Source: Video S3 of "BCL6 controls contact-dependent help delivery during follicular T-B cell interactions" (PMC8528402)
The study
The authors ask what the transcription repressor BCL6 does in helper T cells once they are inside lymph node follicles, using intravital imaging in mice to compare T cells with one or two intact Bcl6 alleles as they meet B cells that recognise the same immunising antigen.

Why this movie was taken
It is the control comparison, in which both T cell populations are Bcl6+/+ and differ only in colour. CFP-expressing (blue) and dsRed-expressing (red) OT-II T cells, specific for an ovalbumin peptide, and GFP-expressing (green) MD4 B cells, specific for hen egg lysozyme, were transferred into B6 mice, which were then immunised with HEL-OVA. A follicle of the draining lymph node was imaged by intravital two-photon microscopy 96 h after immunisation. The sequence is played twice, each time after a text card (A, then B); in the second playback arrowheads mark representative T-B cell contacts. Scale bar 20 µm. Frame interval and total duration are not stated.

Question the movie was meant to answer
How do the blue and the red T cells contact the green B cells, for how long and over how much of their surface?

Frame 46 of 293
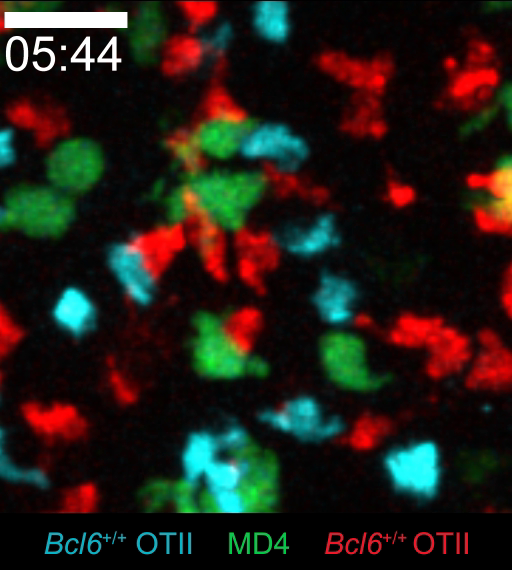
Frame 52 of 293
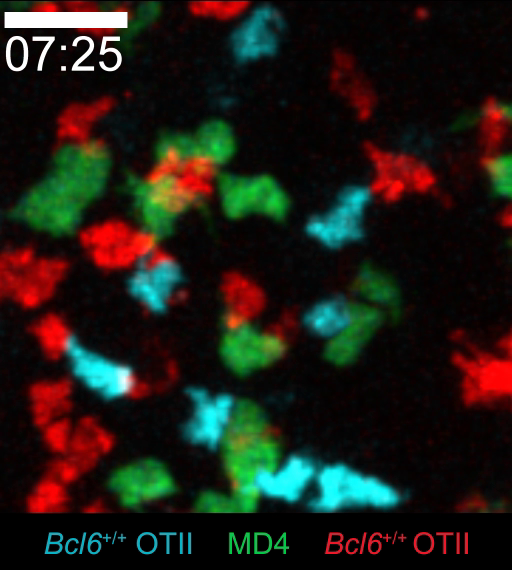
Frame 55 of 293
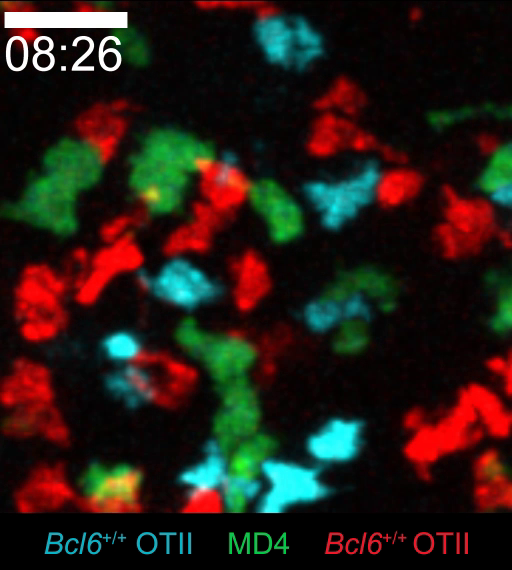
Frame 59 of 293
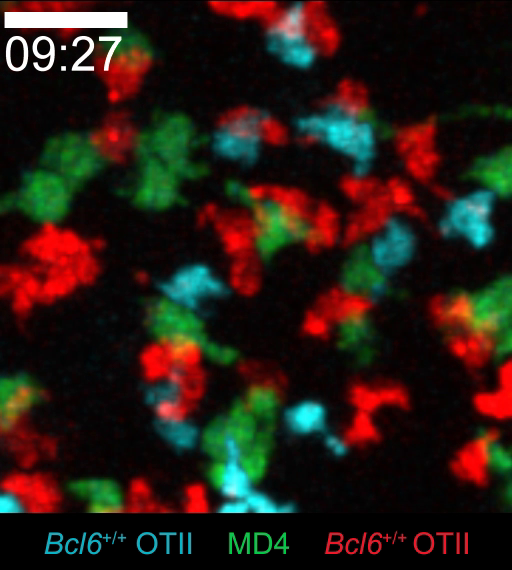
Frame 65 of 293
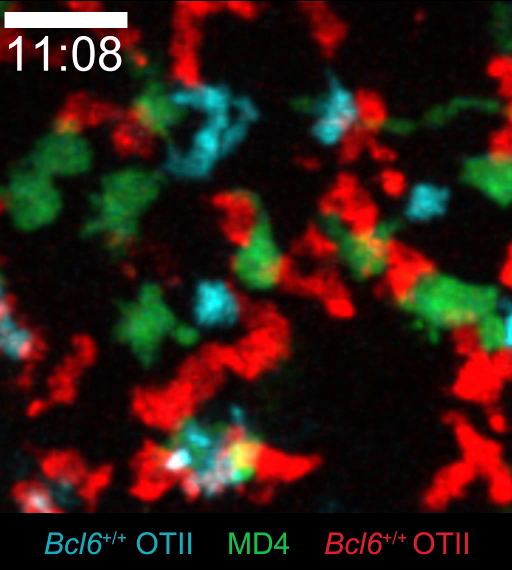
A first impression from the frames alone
A small compact dsRed body stays put while dsRed T cells crawl past. Seen: a small bright dsRed spot, bead or pair of beads, well under T cell size (roughly 2-4 µm), recurs within a few µm of one place in many sampled frames (45, 46, 49, 60, 64-75, 79-91). It then sits at the edge of the right-hand MD4 group and drifts slowly downward (94-128). dsRed T cells nearby move about a cell length per minute. Known: DsRed resists lysosomal degradation, whereas acid quenches GFP and CFP more readily. Inference: it may be debris from a dsRed T cell held in a resident phagocyte or stuck to stroma, or an anchored piece of a T cell. If so, it could be scored as a long dsRed T-B contact when a B cell lies beside it. The CFP population might leave no equivalent remnant, which would bias a reporter-swap control. The notes do not describe it.

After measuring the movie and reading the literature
A small red body stays in place
In one movie of a mouse lymph node follicle, a single red body about 3 µm wide lingers for 29 minutes while T cells crawl past; it carries faint extra green and blue light that red T cells lack, so it may be natural glow or debris in a scavenger cell, and its origin cannot be told from the movie.

The small red body is there: one object in one movie, seen by eye across 89 time points, about 29 min. The seeded tracker found it in 86 of 89. Red cells lie over it twice, where identity is inferred, and automatic linking breaks the track into four. It is about 3 µm wide, often two joined beads, early on with a thin process.

It is slow rather than fixed. In a minute it moves a median 1.7 µm; red and CFP T cells move 4.5 and 5.0 µm. It wanders over 7 by 15 µm, and its mean squared displacement levels off after about ten minutes. That fits a body carried or tethered by something resident.

The test that counts most went against the simple reading. If it were plain dsRed T cell material it should match red T cells in colour. An early comparison seemed to agree, but included cells overlapping green and cyan neighbours. Against isolated red cells the body has about four times the green value and twice the blue, in every frame for green, centred on the body. Autofluorescence would do this; so could a red signal far above the display ceiling leaking into the other channels. Raw data are needed to separate them. Some other small red objects in S3 reach the same level.

Other movies make a resident origin ordinary. Lingering small mixed-colour bodies occur in S4, S5 and S6, three of three where checking was possible, and published Fig. 3 shows them in its panels without comment. S4's colour excess is less secure. A follicular phagocyte is the likeliest host: such cells are stationary, with moving processes that catch fragments (PMC7614509). No host is labelled here, so this is inference, and T cell debris inside it remains possible.

The reader's further claims are not shown. A B cell lies close to the body in 28 of 89 frames, at most about 5.4 min running, so a miscount is possible. But arrowheads mark other, whole cells, Fig. S3 traces whole T cells, and Fig. 2B gives P=0.35 for CFP against dsRed, which cannot exclude rare errors. One red body against no cyan one, with twice as much red in view, says nothing about reporter bias. The paper's text does not discuss the body. This is most likely an ordinary resident object, useful only as a caution for contact scoring.

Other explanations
Free dsRed T cell fragment stuck to stroma, no phagocyte: about 15%. For: red dominance, size. Against: green/blue excess unless due to clipped over-bright red. Anchored or edge-of-depth living T cell: about 12%. For: thin process in early frames, merging with passing cells. Against: small and isolated in most frames; colour differs from red T cells. Several cells in turn: about 2%; against, near-continuous sequence, with two overlaps unresolved. Drift or display artefact: about 1%; against, distinct frames and no correlation with field shift. Miscounted as a T-B contact: not shown. Green lies within 2.8 µm of its centre in 28 of 89 frames, longest run 16 frames, about 5.4 min, so possible; but arrowheads in all 3 freeze segments (frames 204, 216, 230) mark other, whole cells. Equal CFP and dsRed durations, P=0.35 do not exclude rare errors: the dsRed +/+ column has a few points above 15 min. Reporter asymmetry: 1 red against 0 cyan, with red covering 14.7% and cyan 7.4% of area; untestable. A synthetic cyan bead was detected in 84-89 of 89 frames, but only detection, not linking, was tested.

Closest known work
PMC7614509 (opened at matching passages): HEL-OVA immunised mice, intravital imaging; stationary tingible body macrophages catch fragments; both subdiffusive, T and B cells superdiffusive. Same: antigen system, follicle, small slow confined body. Different: labelled macrophages and B cell fragments at day 10; here unlabelled, red, 96 h. Left as new: only one unlabelled example, origin unknown. PMC9385206 (opened at passages): RFP resists lysosomal proteolysis, GFP does not; cultured cells, background only. PMC2276033 and PMC5342341: abstracts only, not opened.

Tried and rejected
My first colour tests found no difference from T cells; wrong, because those red cells included overlaps with green and cyan cells and one tracker kept only 32 frames. Isolated cells gave a clear difference. Same caution applies to the S4 colour test: its spot exceeds the cell median (18.5 vs 6.3) but lies below the cells' upper quartile (41.6), so S4 is less certain. Of 18 other small red object samples in S3, the upper end also reaches the body's level (G 90th percentile 27.3), so the excess is not unique to it. Another short red track near (415,62) proved to be passing T cells and pieces. Broad tracking in S1/S2 was uninformative. Literature searches for T cell debris in contact scoring found nothing matching, which is weak evidence.

